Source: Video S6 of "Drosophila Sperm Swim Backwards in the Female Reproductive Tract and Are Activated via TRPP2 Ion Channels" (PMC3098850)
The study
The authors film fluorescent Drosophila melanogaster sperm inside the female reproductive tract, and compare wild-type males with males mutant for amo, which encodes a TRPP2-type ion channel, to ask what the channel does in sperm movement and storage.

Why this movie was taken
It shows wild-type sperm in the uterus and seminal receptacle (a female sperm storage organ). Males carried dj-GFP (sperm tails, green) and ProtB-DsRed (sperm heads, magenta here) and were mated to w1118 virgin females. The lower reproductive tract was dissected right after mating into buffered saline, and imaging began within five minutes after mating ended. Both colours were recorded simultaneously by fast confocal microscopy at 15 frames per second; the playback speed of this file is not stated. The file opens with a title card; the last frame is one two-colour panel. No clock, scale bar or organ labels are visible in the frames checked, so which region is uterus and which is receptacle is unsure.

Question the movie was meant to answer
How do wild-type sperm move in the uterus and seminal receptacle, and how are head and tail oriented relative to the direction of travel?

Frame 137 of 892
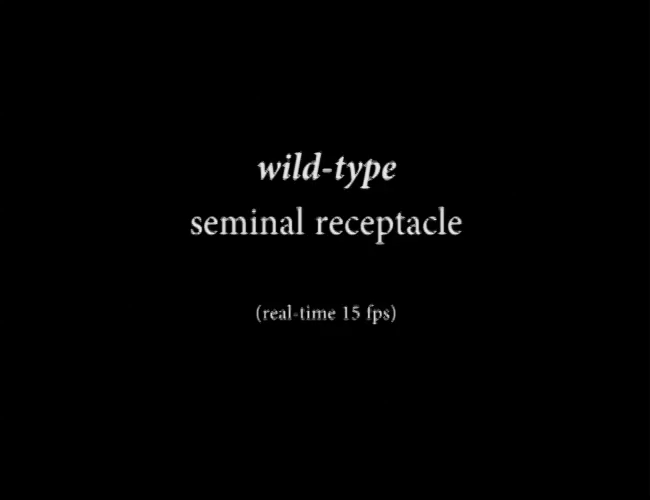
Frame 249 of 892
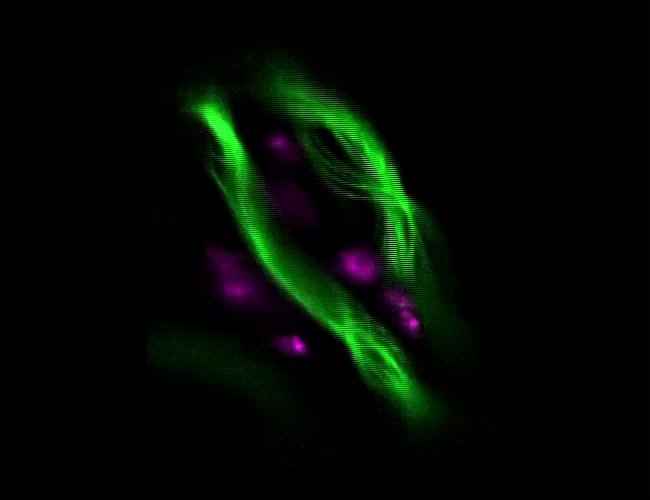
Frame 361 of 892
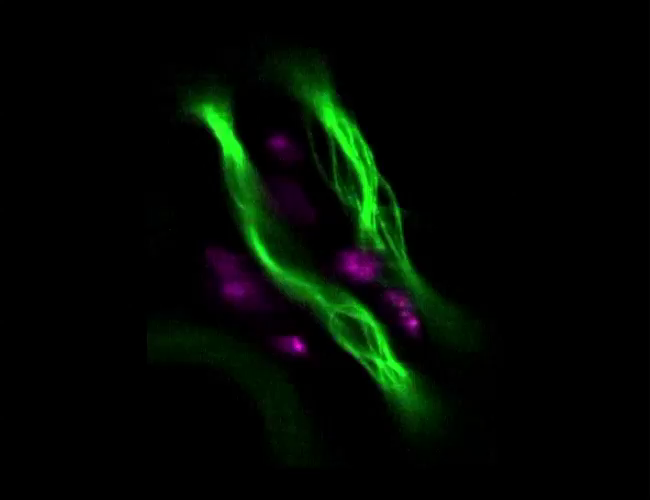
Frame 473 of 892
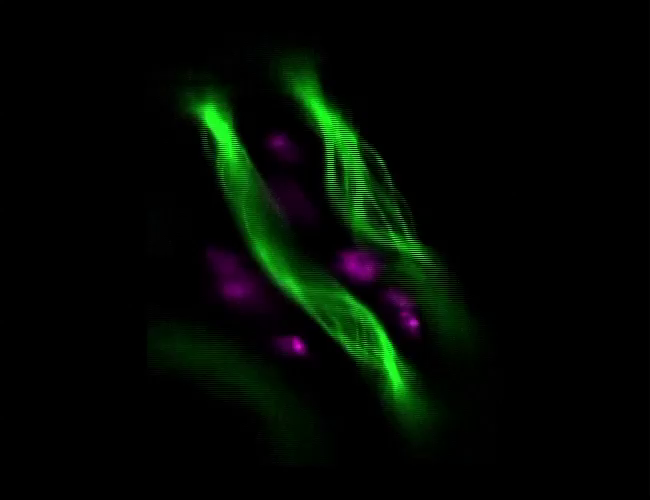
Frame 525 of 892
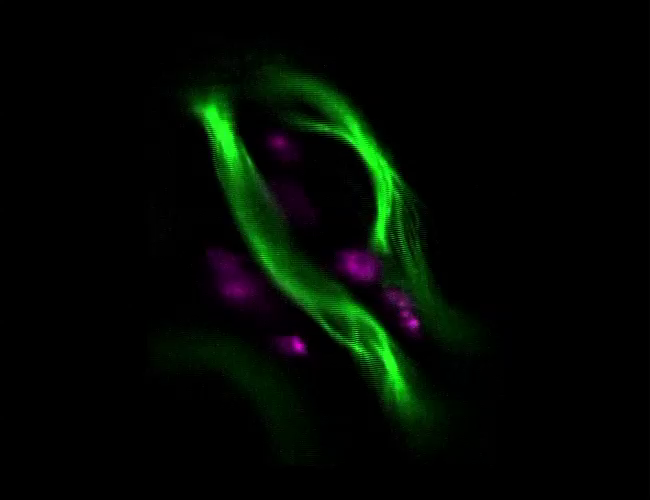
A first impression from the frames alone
One sperm head threads through a full bundle without visibly displacing it, with a strand leading ahead. Seen: a needle-like ProtB-DsRed head glides several of its own lengths in about 1.7 s at a nearly steady pace while the course of the bundle holds, and a fine dj-GFP strand lies ahead of it late in the passage. Inference: a very long cell pulled tail first could slide along its own track, so that only the head marks its progress. The strand cannot be proved to belong to this sperm.

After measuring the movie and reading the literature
One sperm head glides along a packed bundle
One labelled fly sperm head moves along a storage tube full of other sperm tails without shifting the bundle by a large amount; this fits the tail-first swimming the paper already reports, but this cell's own tail was not found.

The test that would settle this could not be run: the head's own tail cannot be told from its neighbours, because all carry the same green label. The substitute test, loss of green behind a tail-first cell, did not support the reading.

Drosophila sperm have a very long tail and a short rod-like head, and the source paper argues that they swim tail first inside the female. The first reader picked out one head moving through a crowded limb of the seminal receptacle and proposed that it slides along its own track.

The head is real, but it is one passage of one head in one clip. It stands 7-13 standard deviations above the same place at other times in all 14 decoded frames from 257 to 283 and covers about five of its apparent lengths in 1.7 s. The pace averages 6.0 pixels per frame, with uneven steps. There is no scale bar; with an assumed head length this is about 30 um/s, near the paper's mean of about 36.

The bundle did not visibly give way. Simulated shifts show that the test finds 2 pixels 91% of the time but 1 pixel only 30%. At the moment of passage the bundle's centre in fact moved by 0.86 pixels, as large as only 7% of control times. So a large displacement is excluded and a small one is not.

Bulk flow is unlikely: a side fork stays in place and green shows no peak at the head's velocity. In that window green scored higher against the head's direction than with it, which I have not explained.

Strands lie ahead of the head late in the passage, but the mesh always holds strands there. Green along the path fell 8%, within control variation, although a 20% loss would have been found 89% of the time. The tail may be dim, out of focus or away from the path. Tail-first travel here is inferred from the paper's 220 of 222 sperm.

That behaviour is the paper's main finding. Figure 3C, Video S3 and Video S4 show single receptacle sperm with the head trailing, and Figure 4D plots head tracks along the receptacle. None of the five other movies repeats the packed passage with a visible tail.

The nearest opened paper is therefore the source itself. What is left is how a sperm passes packed neighbours, a fair question because heads mostly stop in the packed seminal vesicle. One passage cannot answer it. A few double-labelled sperm among unlabelled ones could.

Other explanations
1. Head-first swimming, probability 0.12. For: this clip does not show the tail's side; the paper discusses head-first exit from storage. Against: 2 of 222 in the paper; no green gain behind the head.
2. Flow or peristalsis carrying the head, 0.09. Against: static fork and no green peak at its velocity. For: only one head, so no neighbouring head could be compared; unlabelled fluid flow is not excluded.
3. Green bleed-through or a moving crossing of tails, 0.02. Against: rod shape, z 7.4-13.4 in 14 of 14 frames, one path.
4. Detached head carried by neighbouring tails, 0.02. For: no tail found. Against: no specific evidence.

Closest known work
PMC3098850 (source, opened): nearest. Same tail-first movement and receptacle head tracks; left over is one unmeasured detail, the bundle's response to one passing head.
PMC10786823 (opened in part): protamine-labelled heads mostly stop in the packed seminal vesicle while tails beat, and move swiftly in ejaculatory duct and uterus; different organs, bundle response not measured in the part read.
PMC10847118 (opened, passages): stored sperm heads point toward the proximal receptacle at 24 h; no head tracking in those passages.
Searches gave no closer hit; open-access titles and abstracts only.

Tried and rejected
Green-loss test: -15% (p 0.07), -7% (p 0.20), -8% (32% of controls as large): not significant after normalising, though it would detect a 20% loss 89% of the time.
Displacement claim of 'about 1 px' sensitivity: withdrawn after synthetic tests.
First speed fit (6.54 px/frame, weak frames included): replaced by 6.0.
S3 head segmentation failed at one threshold; a peak tracker worked in part of the clip only, giving a rough 55 um/s.
Single-field view to avoid combing: leading strand still not assignable.
S1 line search: head streaks 1.40-1.65 at -5, -2 and +2 px/frame against a shuffled maximum of 0.99-1.27, but green too exceeds its shuffled range (1.22 against 0.79-1.02), so two-way traffic is only suggested.

